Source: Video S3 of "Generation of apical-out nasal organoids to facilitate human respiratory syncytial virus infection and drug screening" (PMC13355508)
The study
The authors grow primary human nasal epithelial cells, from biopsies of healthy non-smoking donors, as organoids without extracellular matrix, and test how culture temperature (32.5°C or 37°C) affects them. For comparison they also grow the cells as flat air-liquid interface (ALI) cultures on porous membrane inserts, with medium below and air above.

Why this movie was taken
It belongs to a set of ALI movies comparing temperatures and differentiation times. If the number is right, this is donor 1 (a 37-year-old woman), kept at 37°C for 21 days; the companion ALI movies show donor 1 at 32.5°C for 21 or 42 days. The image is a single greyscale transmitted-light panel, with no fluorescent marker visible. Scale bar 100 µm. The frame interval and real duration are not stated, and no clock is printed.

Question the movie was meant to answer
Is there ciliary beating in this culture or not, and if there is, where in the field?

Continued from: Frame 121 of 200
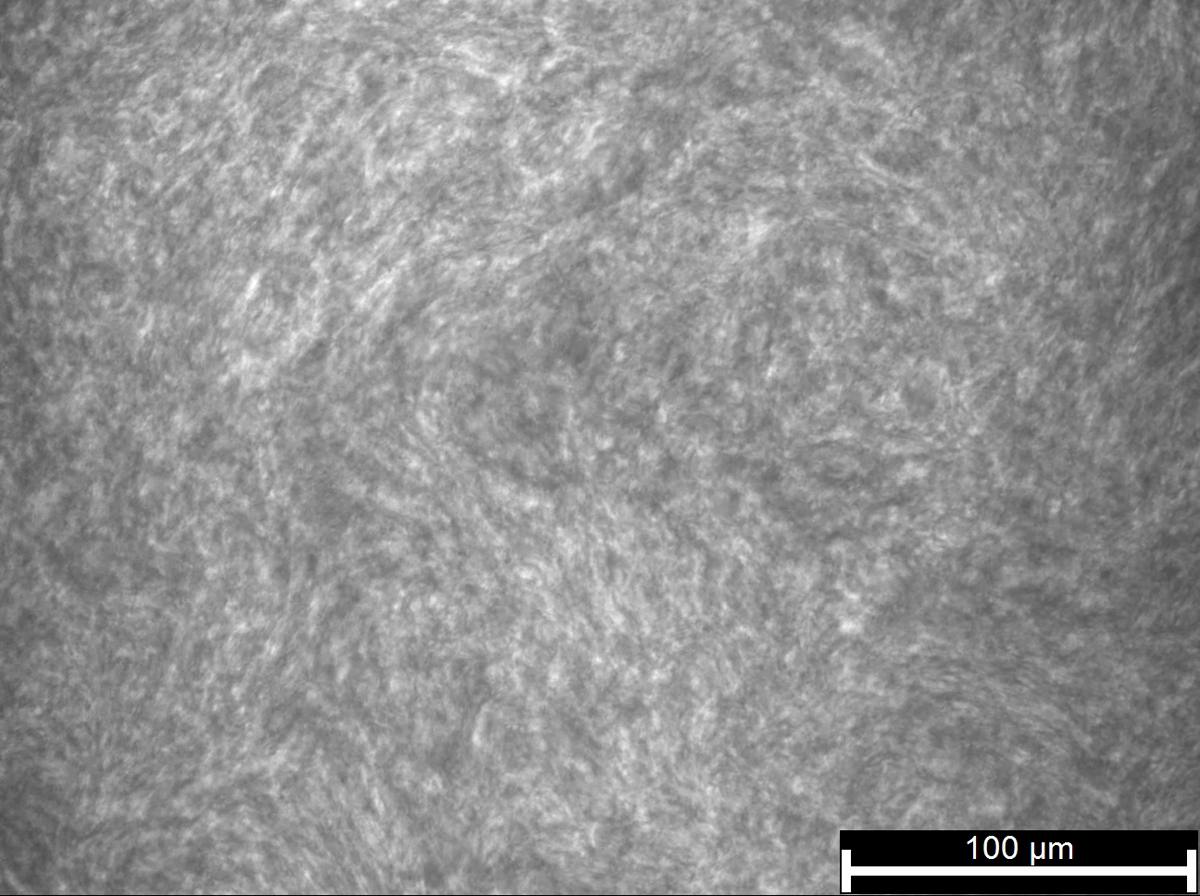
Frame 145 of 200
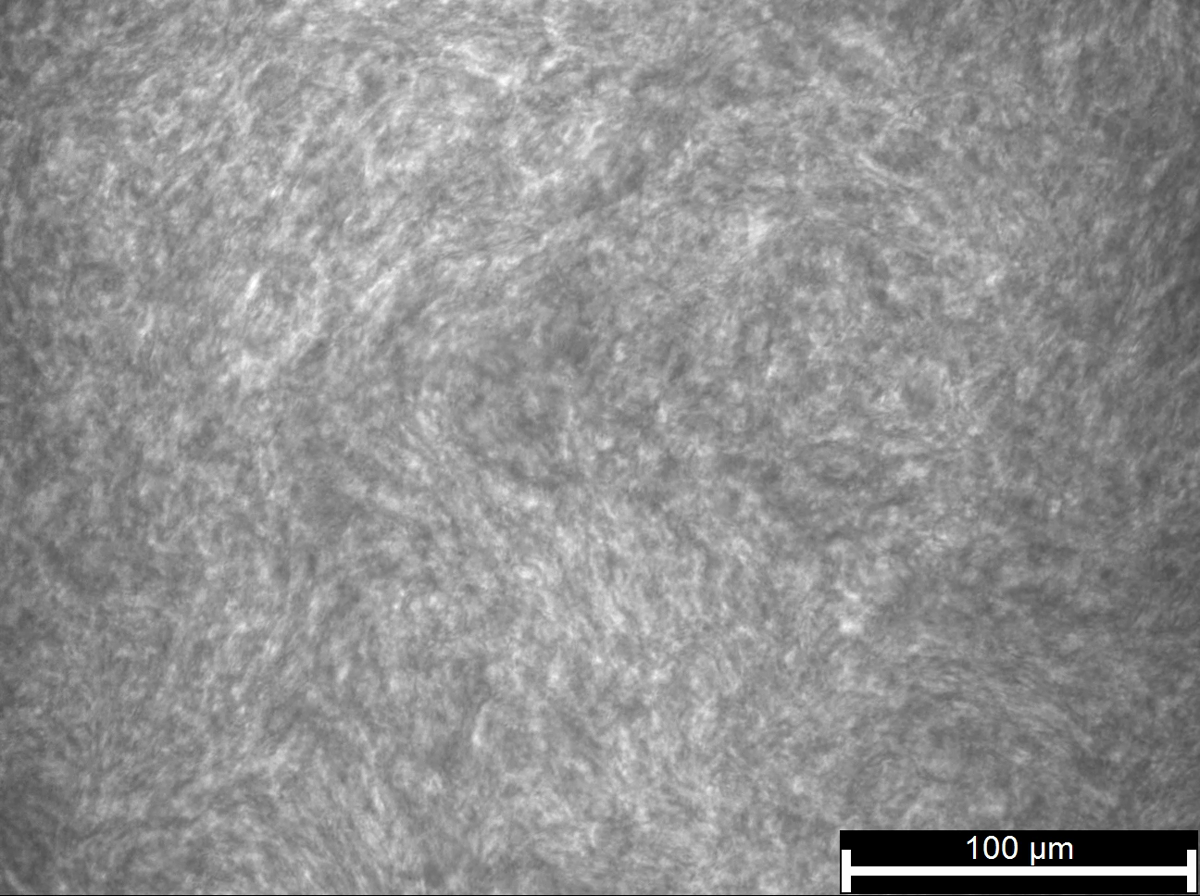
The epithelium's probable beating sites are unchanged, and the edge of the largest patch that had weakened now flickers strongly again. Because the whole patch keeps nearly the same overall strength and pace, the recovery probably reflects a few cells, or neighbours drifting back into phase, and not a general rise in ciliary activity. The patch beside the small ring-like feature still cycles slightly faster, every 5 to 6 images against about 6 in the largest and 7 in the site across the granules.

The bright streak and partial ring keep their outlines and vary little more than quiet tissue, so they mark no strong beating site. Beating is again unaccompanied by visible transport. Airway cilia can beat beneath a very thin mucus layer without carrying visible material, or beat in mismatched directions that cancel the flow, and this view does not separate those possibilities.

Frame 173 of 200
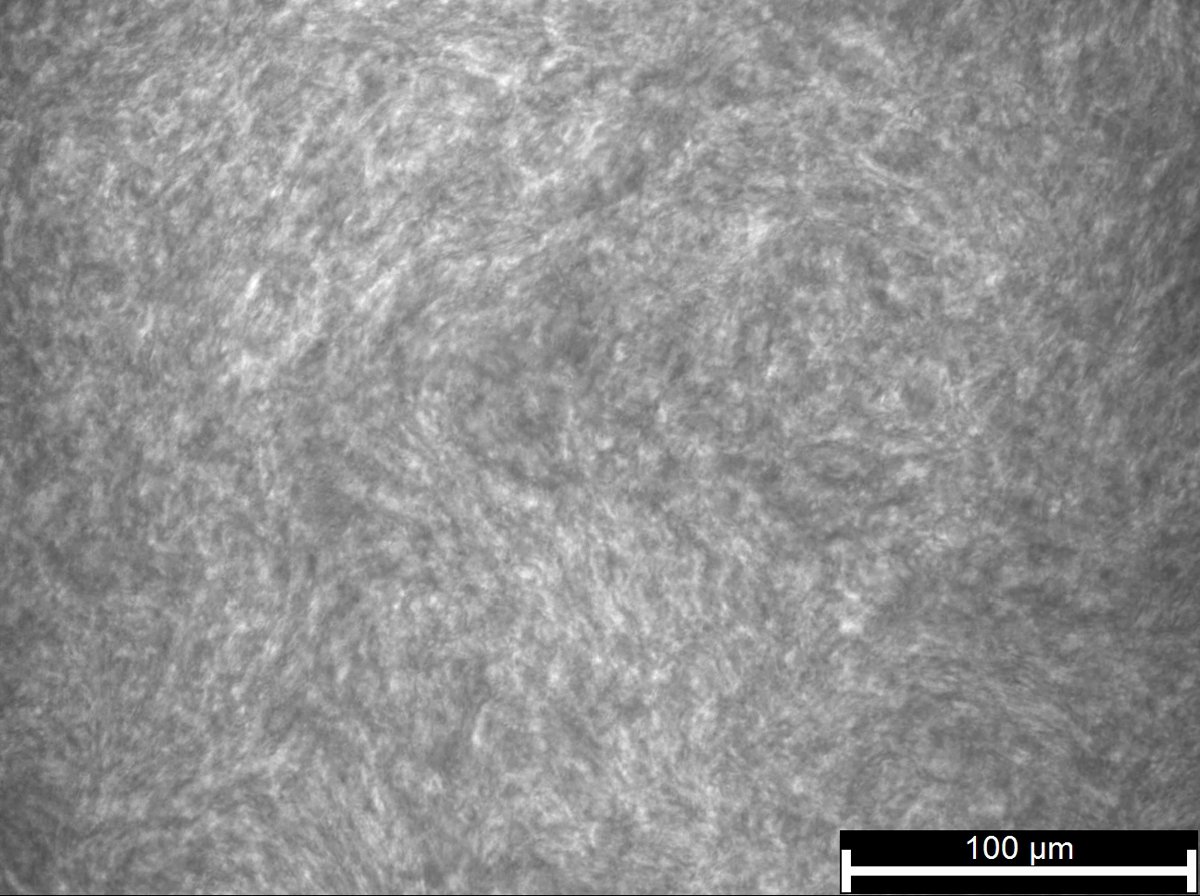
The epithelium keeps beating, most probably, in the same patches and at nearly the same rates, about three times above the background change, and strong and quiet tissue have recognizable borders. The clearest quiet island, roughly 50 µm across, takes in the partial ring and bright streak; the largest active patch begins a few tens of micrometres away. Flicker between the granules and the ridge is weaker and slower, so cilia there may be fewer, less aligned or farther from focus.

Such a mosaic fits other nasal cultures, where beat frequency varies in patches, and where mucus-poor areas show ciliary motion well but carry almost nothing (PMC13672628). Vigorous transport of visible mucus is absent here, but that does not mean the cilia are idle: clear fluid could move unseen, and slow transport may need a longer record.

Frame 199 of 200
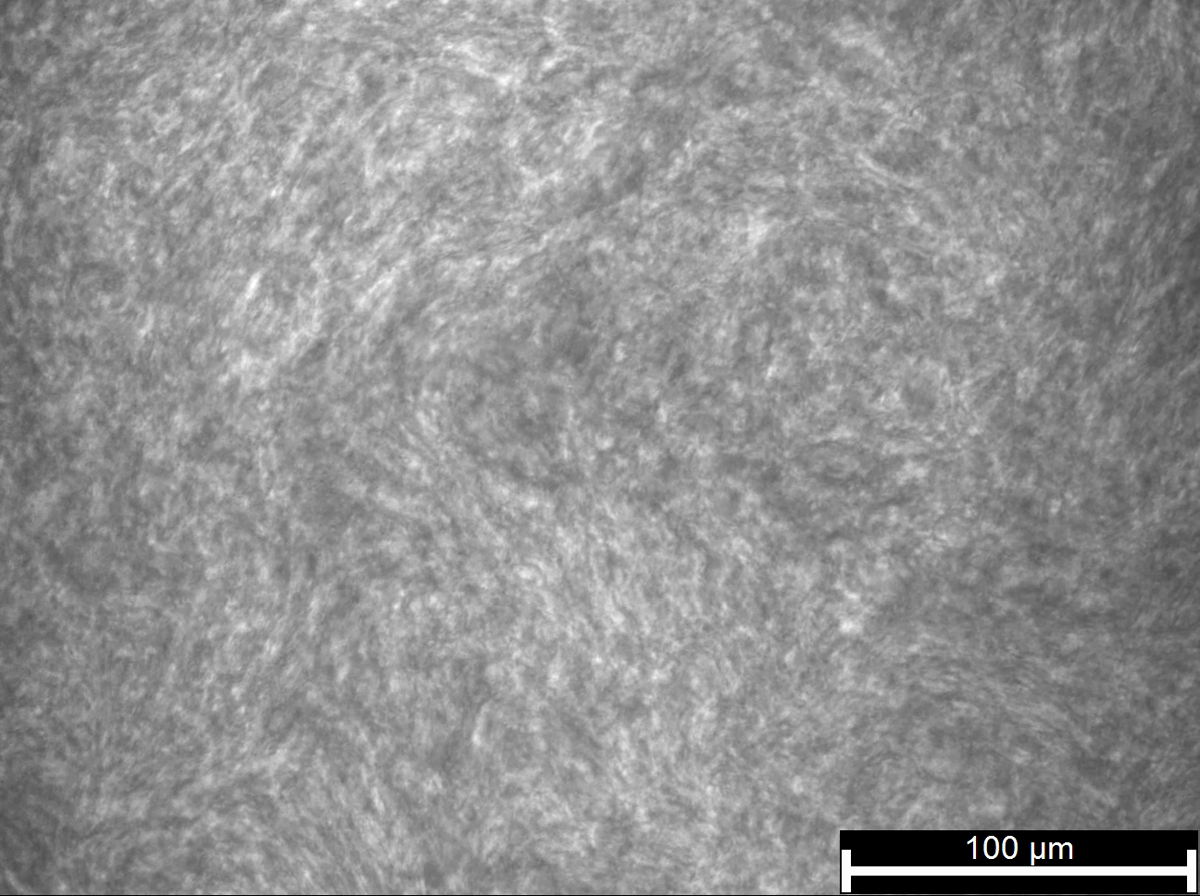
The epithelium ends the record still flickering rhythmically in its original patches, about every 6 to 7 images, with the bright streak, partial ring and main grain in place. Ciliary beating is therefore probably continuous through the film. It is clearest in the large patch about 60 µm from the streak, beside the small ring-like feature, and in several smaller sites; the tissue around the partial ring shows little.

No mucus or debris is carried, so the movie shows motile activity without visible clearance. Whether the quiet areas lack cilia or hold immotile ones remains open, and acetylated tubulin staining of the same spots would separate these. The true beat rate needs the frame interval, and one culture cannot show whether 37°C itself produced this pattern.

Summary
In a nasal epithelium, multiciliated cells use dynein to bend their motile cilia, and secretory cells supply the mucus those cilia carry. Basal cells replace both. This culture, probably donor 1 after 21 days at 37°C, forms a continuous sheet across about 340 µm. From start to finish, patches of it flicker rhythmically in place, most probably because their cilia are beating. The coarse pattern of bright streak, partial ring, granules and grain stays fixed; it probably comes mostly from cell bodies, settled mucus or the insert, with the cilia adding only a faint modulation that is hard to see by eye.

The kymograph crosses the largest active patch. Its fluctuating band, strongest from about frame 130, is part of that patch and not an isolated cell or compression. No visible material is transported.

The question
Yes, there is probably ciliary beating, and it is patchy. The strongest site, at least 60 by 45 µm and reaching the edge of the view, lies about 60 µm from the bright streak on the side away from the partial ring. A second, about 35 by 25 µm, borders the small ring-like feature near the granules, and smaller sites are scattered beyond. These patches change about three times as much as quiet tissue. Roughly half the field has some periodic flicker, though light scattered from neighbours may widen that area. The cells around the partial ring and streak are in one of several quiet islands.

Most strong sites cycle every 5 to 7 distinct images, or 10 to 14 frames because each image is shown twice. Different patches keep different paces, which lamp flicker or vibration could not produce, and the quiet islands lack the rhythm. The probable 32.5°C, day-21 companion film, measured the same way, shows almost none beyond one small site. The frame interval is unknown and cycles could be skipped between images, so I cannot give a beat rate in hertz.

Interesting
1. Active patches keep their own paces: about 5 images per cycle beside the ring-like feature, 6 in a small patch near the largest, and 7 on the other side of the granules. I am confident of the differences between patches, but less so of their cause, which could be cell maturity, mucus load or skipped cycles. Patchy beat frequency is also seen in other nasal cultures (PMC13672628). High-speed recording at a known rate, then acetylated tubulin staining of the same spots, would test this.

2. Beating occurs without visible transport. The surface may have had little mucus, the strokes may not be aligned, or the record may be too short. Confidence in any one cause is low. Adding fluorescent beads and mapping their flow, then staining basal bodies and Vangl1 to read stroke direction, would separate these.

3. Quiet islands, some around 50 µm across, lie beside active patches, and one includes the 25 µm partial ring. They could contain secretory or immature cells, immotile cilia, or cilia hidden by mucus or focus. Confidence is low. Gentle washing, a focus series and staining for acetylated tubulin, MUC5AC and MUC5B would distinguish them. Several donors and fields would be needed before linking the pattern to temperature.

